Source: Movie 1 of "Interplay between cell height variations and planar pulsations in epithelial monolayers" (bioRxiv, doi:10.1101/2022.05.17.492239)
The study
The authors culture confluent monolayers of MDCK (dog kidney epithelial) cells, in which spontaneous in-plane pulsations were already known, and combine imaging with a continuum mechanical model to study the monolayer's movements and shape in three dimensions.

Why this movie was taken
To view one domain of a living monolayer in 3D over time. The cells express E-cadherin-GFP (green, cell-cell contacts). The coverslip carries a grid of TRITC-labelled fibronectin (red here), 120 µm wide, around square gaps of 150 µm (dark square) coated with PLL-g-PEG, which reduces adhesion. No drug treatment is mentioned. Top: the same domain at two confocal planes, 2.5 µm (left) and 8 µm (right) above the fibronectin surface (0 µm). Bottom: 3D surface view in which colour encodes height, with a colour bar from 0 to 10 µm. Z step 0.5 µm. Scale bar 100 µm. Clock in hh:mm, 00:00 to 22:20, about 20 min per frame (from the clock and frame count).

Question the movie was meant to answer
How is cell height distributed across the monolayer, and does it change over time or in relation to in-plane movements?

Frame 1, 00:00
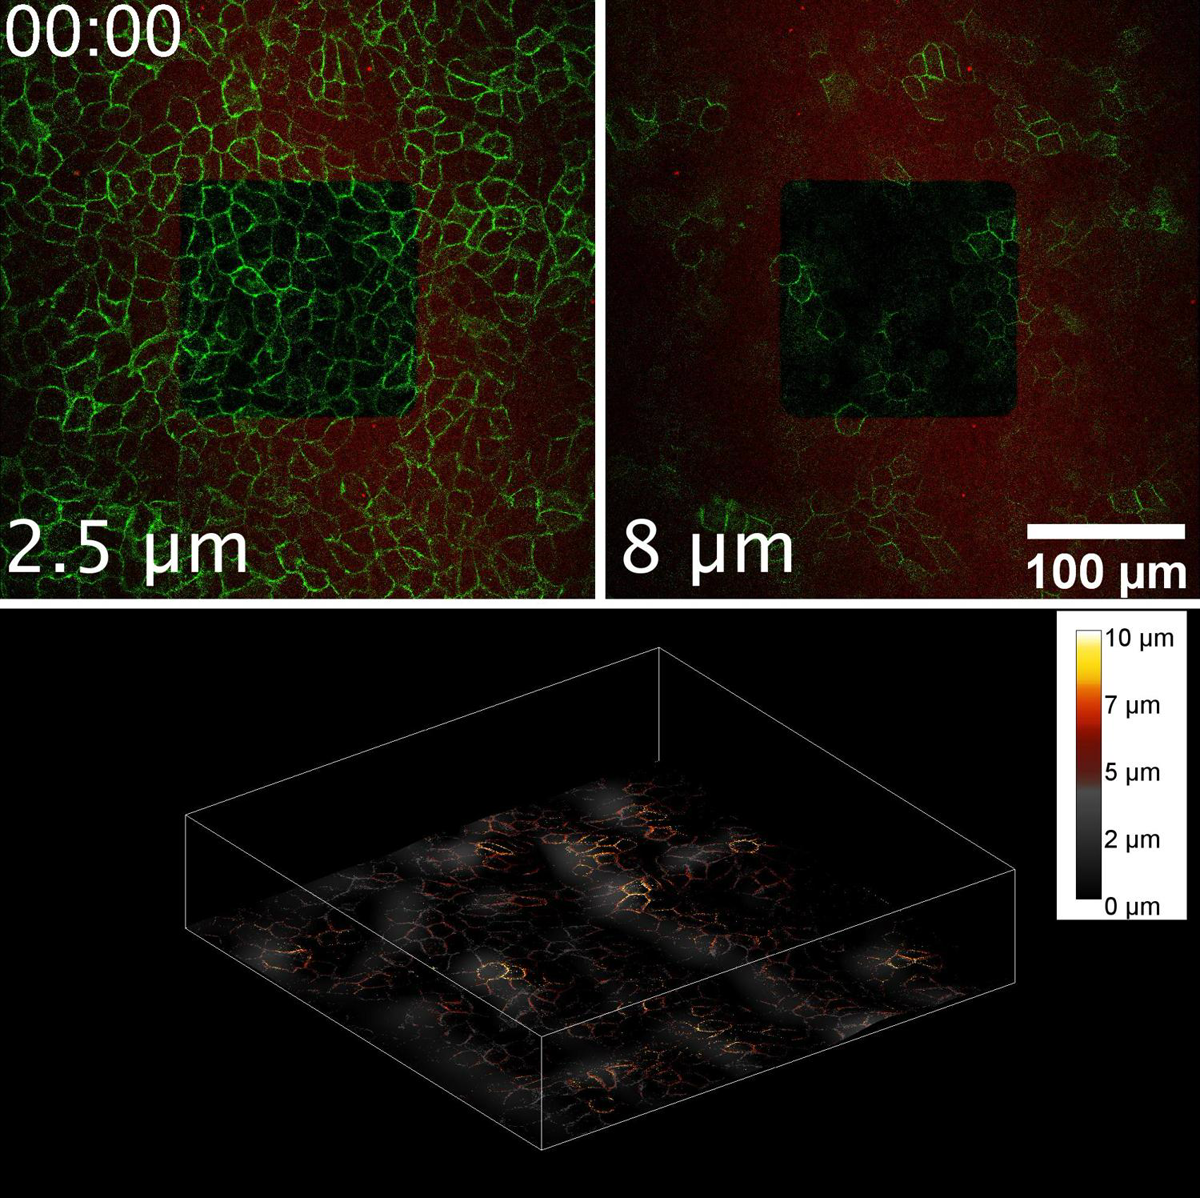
This is a confluent MDCK sheet, in which E-cadherin holds neighbouring cells together and, through catenins, couples their contractile actomyosin cortices. Integrins grip the fibronectin, allowing cells to pull and crawl, so each cell's shape reflects a balance between its own contractility, neighbours' pull and adhesion below. If cells roughly conserve volume, converging in the plane should make them taller and spreading should flatten them. The experiment asks whether the known in-plane pulsations have such a height counterpart, or whether height varies independently of them. The weakly adhesive square tests how much the substrate matters: cells there probably rely more on their neighbours for anchorage.

At the start, the sheet is already closed across the square, where E-cadherin outlines a continuous mosaic at 2.5 µm. Height is uneven, however: at 8 µm only scattered cells and small clusters still show contacts, including groups at the square's sides and others over fibronectin, and the surface view places these contacts at about 7–10 µm among lower neighbours. Tall cells thus occur on both substrates, often in multicellular patches, suggesting that neighbours share a mechanical state, though local crowding could do the same. Faint contacts above and below the square may mean thinner cells or just weaker signal. One frame cannot show whether these peaks are lasting or transient.

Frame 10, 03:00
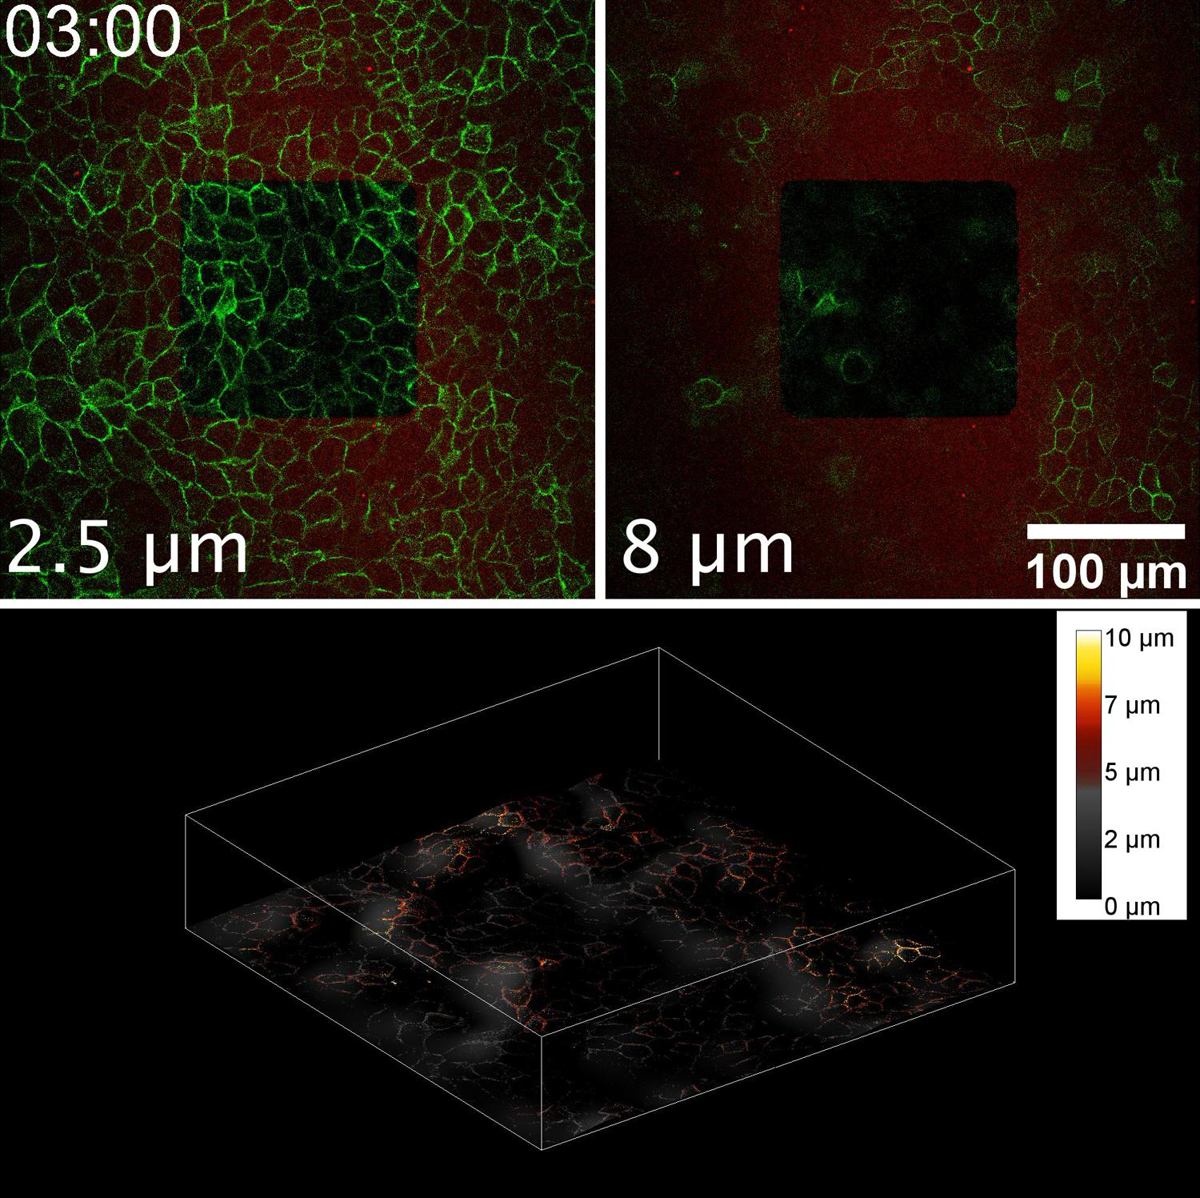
The monolayer is redistributing its height within three hours while its contact network stays largely continuous at 2.5 µm, so its tall patches are transient states rather than fixed features of particular places. At 8 µm most of the groups along the square's sides and below it have dropped out. Meanwhile a coherent patch of many cells has gradually risen over fibronectin beside the square's lower right corner, and the tall group above the square has broadened. Height goes with packing: the lower-right patch now holds about a fifth more cells in the same area, while the square's interior has lost about a tenth of its cells, as tissue drifts at roughly 8–13 µm/h. Convergence at roughly constant volume would give this, although volume is not measured. Contractile cortices and crawling could draw tissue together in one region and stretch it in another over this time.

Within the square, a few tall cells persist on the left, around a compact cell with dense E-cadherin and neighbours radiating from it. This is probably local constriction, perhaps early extrusion, but no cell is seen leaving.

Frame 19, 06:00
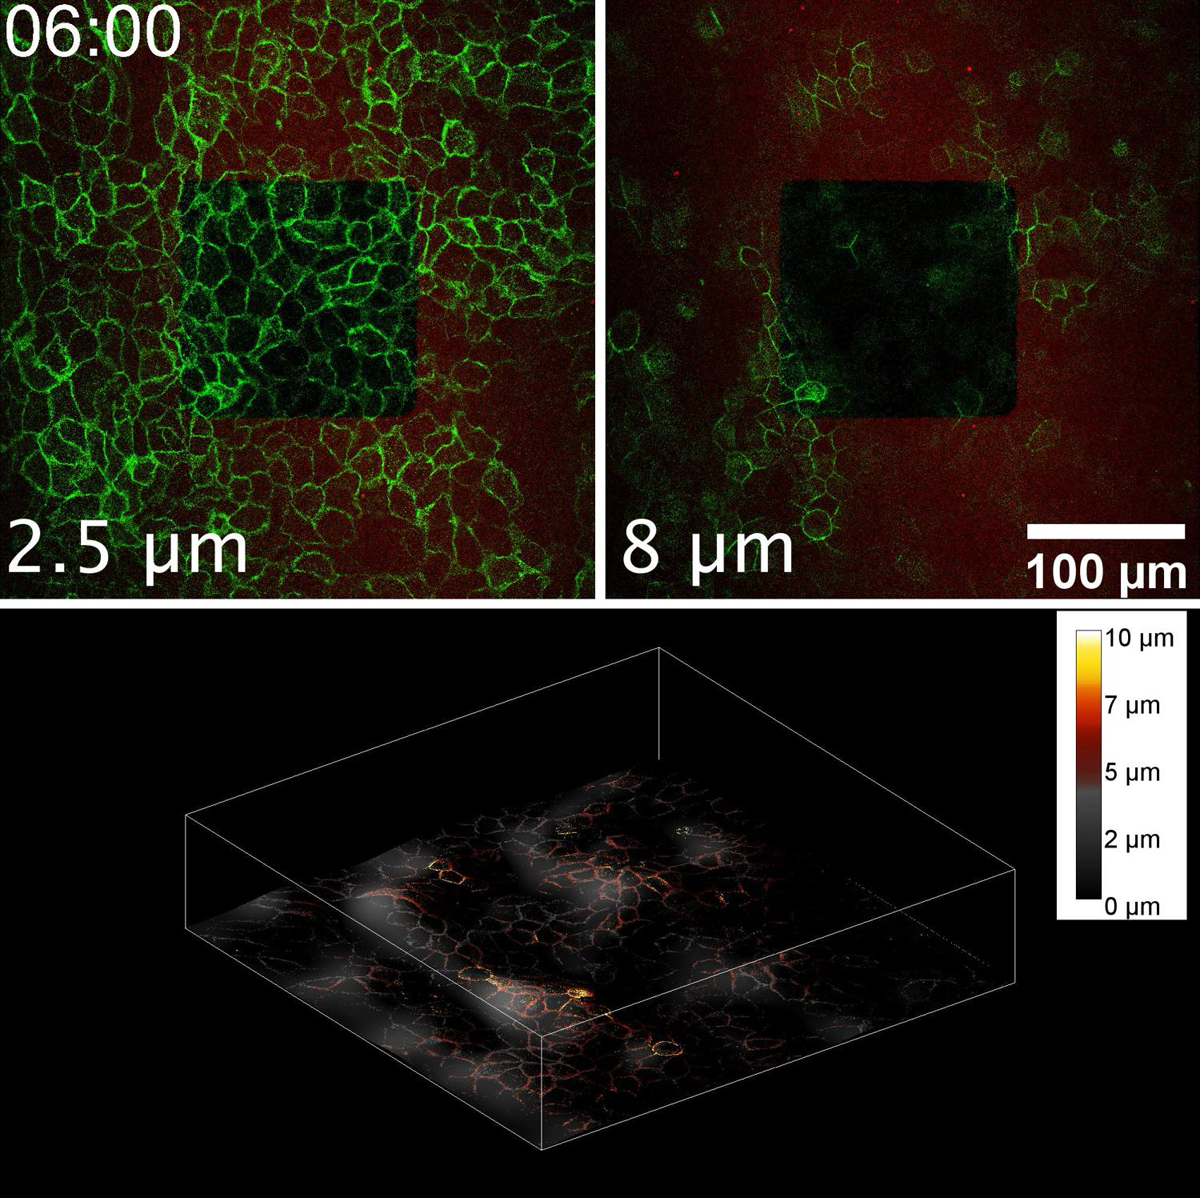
The height pattern is turning over: one territory flattens and spreads as another thickens. Beside the square's lower right corner, the tall patch faded from 8 µm between about 03:20 and 05:00 while the tissue there expanded in the plane by roughly half. Its contacts are now sparse and dim even at 2.5 µm, so its cells have probably thinned below that plane, though small gaps cannot be excluded. Meanwhile, cells around the lower left corner rose into a chain running along and below the square's edge, where about a third more cells now share the same area, as convergence at roughly constant volume predicts. Tall contacts brighten everywhere at 06:00 itself, so a small focus shift probably exaggerates the last step.

Above the square, the tall patch shifted toward the upper right corner and continued into the square before it subsided, leaving tall contacts mainly at the right edge and on neighbouring fibronectin. Height states thus cross the adhesion boundary.

A compact, E-cadherin-dense cell appears to have travelled down the square's left side to its lower corner with the local tissue flow. It is still dense at 2.5 µm, so it has not left the sheet.

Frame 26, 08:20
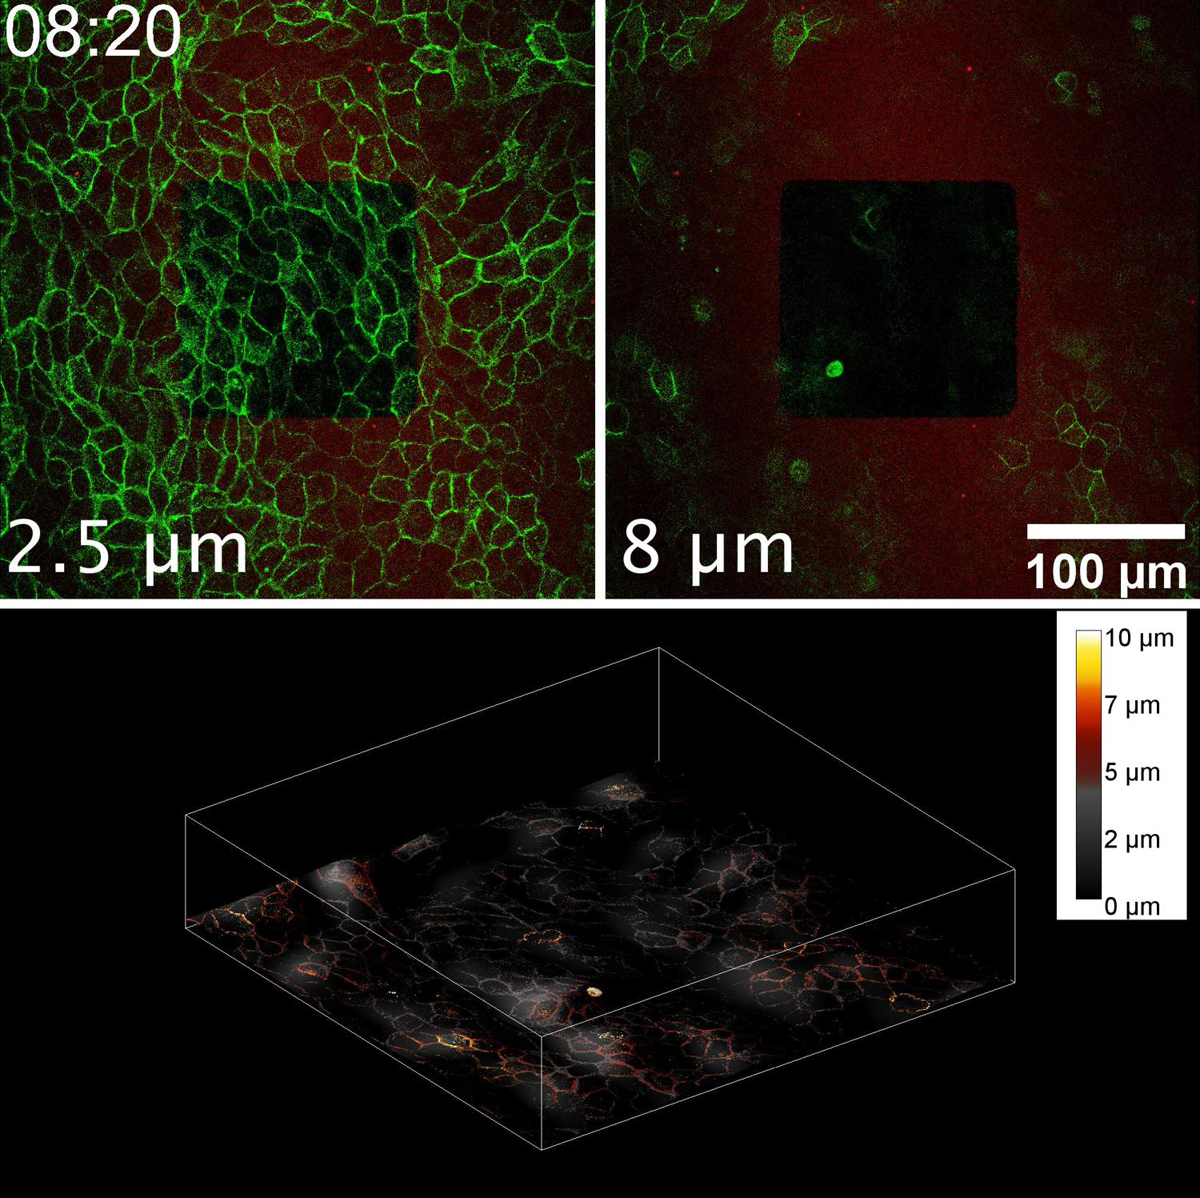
The sheet has begun a fast collective flow, stretching the square's interior while re-thickening the tissue that had thinned. After about 07:00 the tissue swings from a downward drift to a rightward stream of about 17 µm/h across both substrates. Beside the square's lower right corner the flow converges, contacts form a closed mosaic at 2.5 µm again, and by 08:00–08:20 a group reaches 8 µm, about five hours after the 03:00 peak. One return cannot establish a period.

Cells inside the square are now mostly low and many are elongated along a shared direction while the interior expands and holds about a fifth fewer cells than at the start, so stretch probably flattens them; weak adhesion evidently doesn't keep cells tall. The lower-left chain mostly dropped out by about 07:20.

Two single-cell events stand apart. In the square's upper left, a cell rounds into a tall ring at 07:40 and becomes two adjacent small rings by 08:00, a division that briefly lifts one spot. The compact cell is extruded: its dense signal fades at 2.5 µm after 06:20, neighbours' contacts radiate toward it at 8 µm around 07:00, and it ends as a rounded body above low, connected cells. Neighbours' actomyosin cables and basal protrusions close such sites in other epithelia (PMC7810754).

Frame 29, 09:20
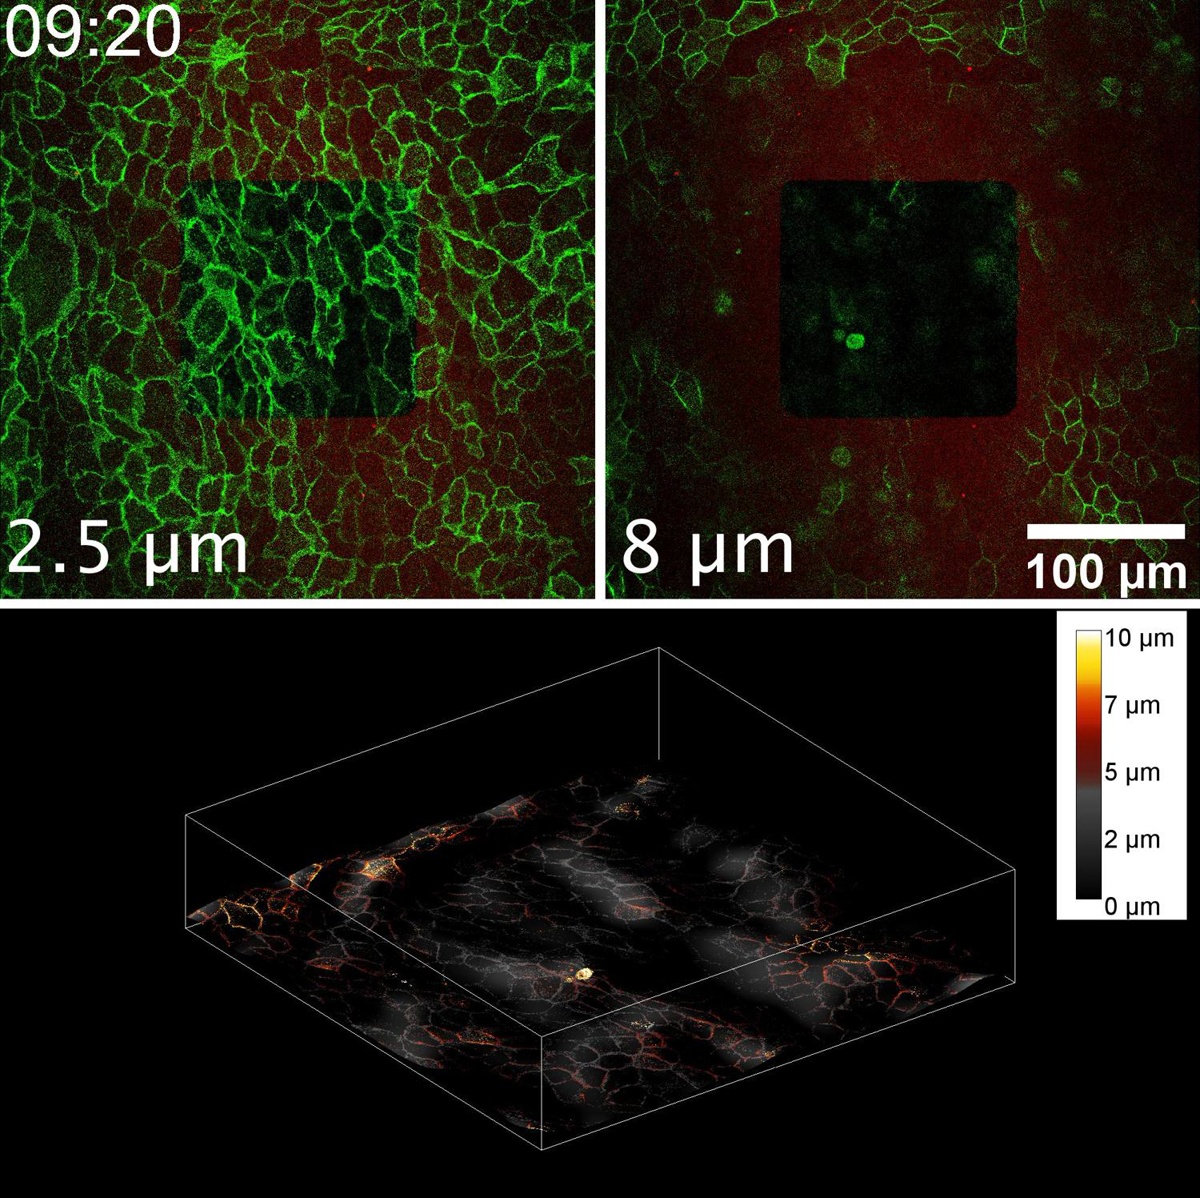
The sheet is near its most spread state and is streaming sideways as one body, with height building only in parts of the square's surroundings. Cells move rightward at about 20 µm/h across both substrates, and the field now holds about a fifth fewer cells than at 00:00; the interior, at its sparsest, has lost nearly a third and stays low. Beside the lower right corner, the re-thickened group grows from a few cells into a broader mosaic at 8 µm. Above the square, where tissue starts to converge, tall cells spread from a few clusters into a nearly continuous arc at 7–10 µm. Tall contacts brighten everywhere at 09:20 itself, so a small focus shift probably adds to the last step.

Cells crossing the square's lower edge are drawn into long strips pointing toward the interior, and the extruded body moves roughly 20 µm up and rightward, carried with the tissue beneath it. Crawling or contraction ahead could be pulling these cells, with stretch holding them flat.

A smaller rounded body accompanies the extruded one from 08:40, consistent with fragmentation during apoptosis, although no death marker confirms it. E-cadherin contacts stay continuous around that site, so the epithelium remains sealed there.

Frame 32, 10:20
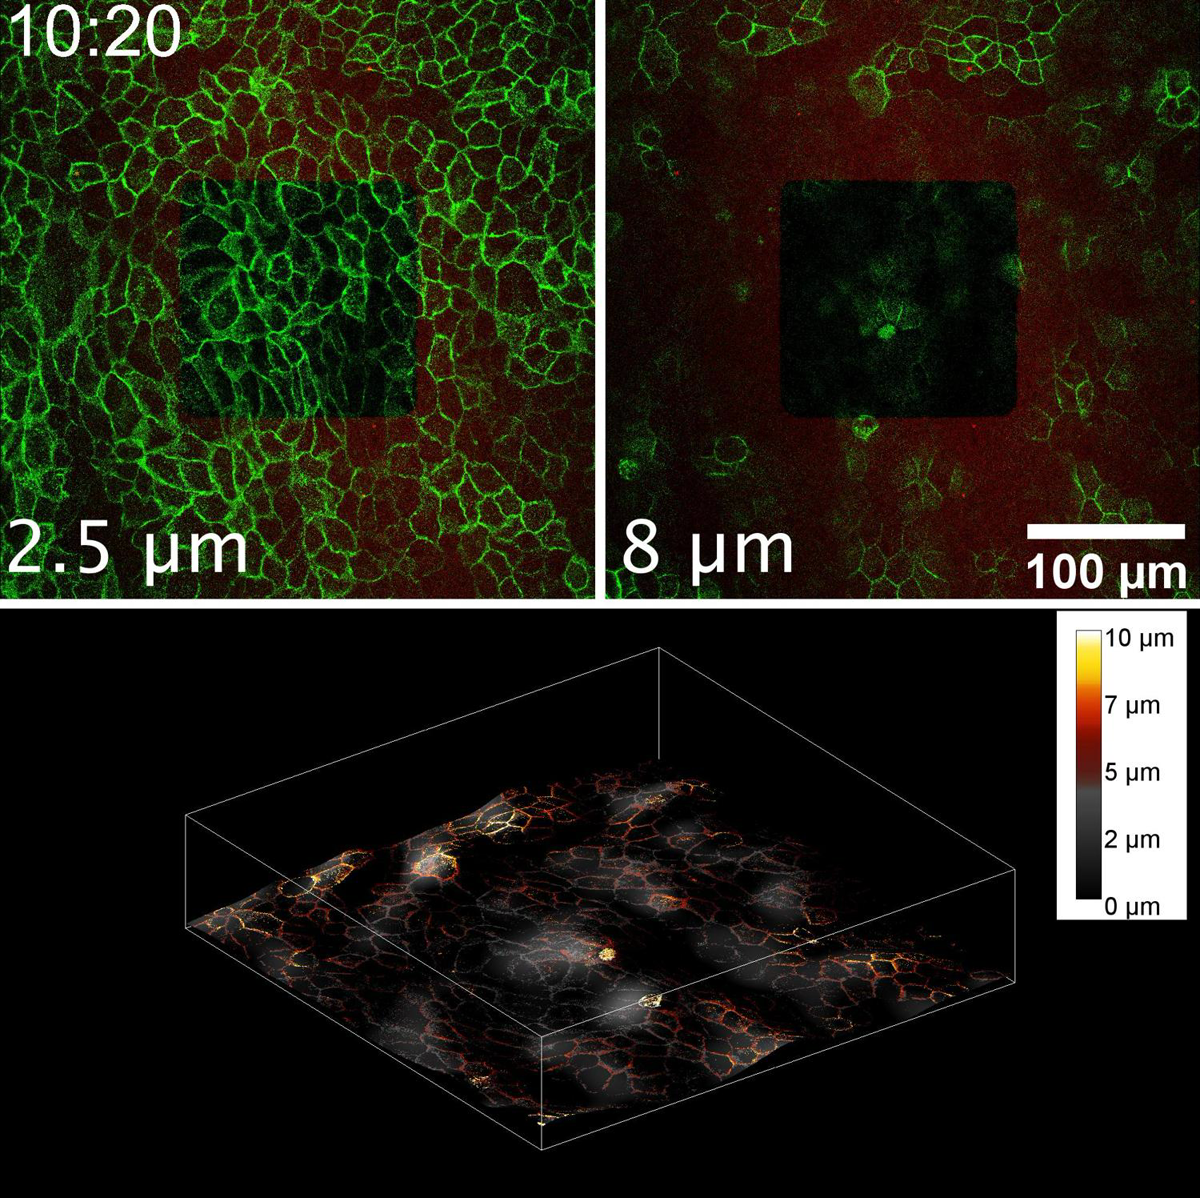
The sheet switches from spreading to converging, and the square's interior starts to thicken. Tissue above the square moves down at about 14 µm/h and tissue below moves up at about 17 µm/h, while the whole sheet still drifts rightward at 12–20 µm/h. The landmarks show both motions: the extruded body shifts about 20 µm, mostly sideways with the drift; a rounded body below reaches the square's lower edge; and a tall, E-cadherin-rich cell above comes roughly 35 µm down and across. The interior shrinks by about 15% in area and regains cells. At 2.5 µm, small, tightly packed cells now occupy the middle, with elongated cells below pointing toward them; by 10:20, faint contacts radiate at 8 µm around the extruded body. This fits convergence raising cells at roughly constant volume. Local contraction around the extrusion site could contribute.

Meanwhile, the lower-right patch peaked around 09:20–10:00 and broke into scattered strands by 10:20, its second rise and fall, which strengthens the case for oscillation, although the patch's upward drift may account for part of the loss. Above the square, the tall arc reorganises into separate clusters rather than collapsing.

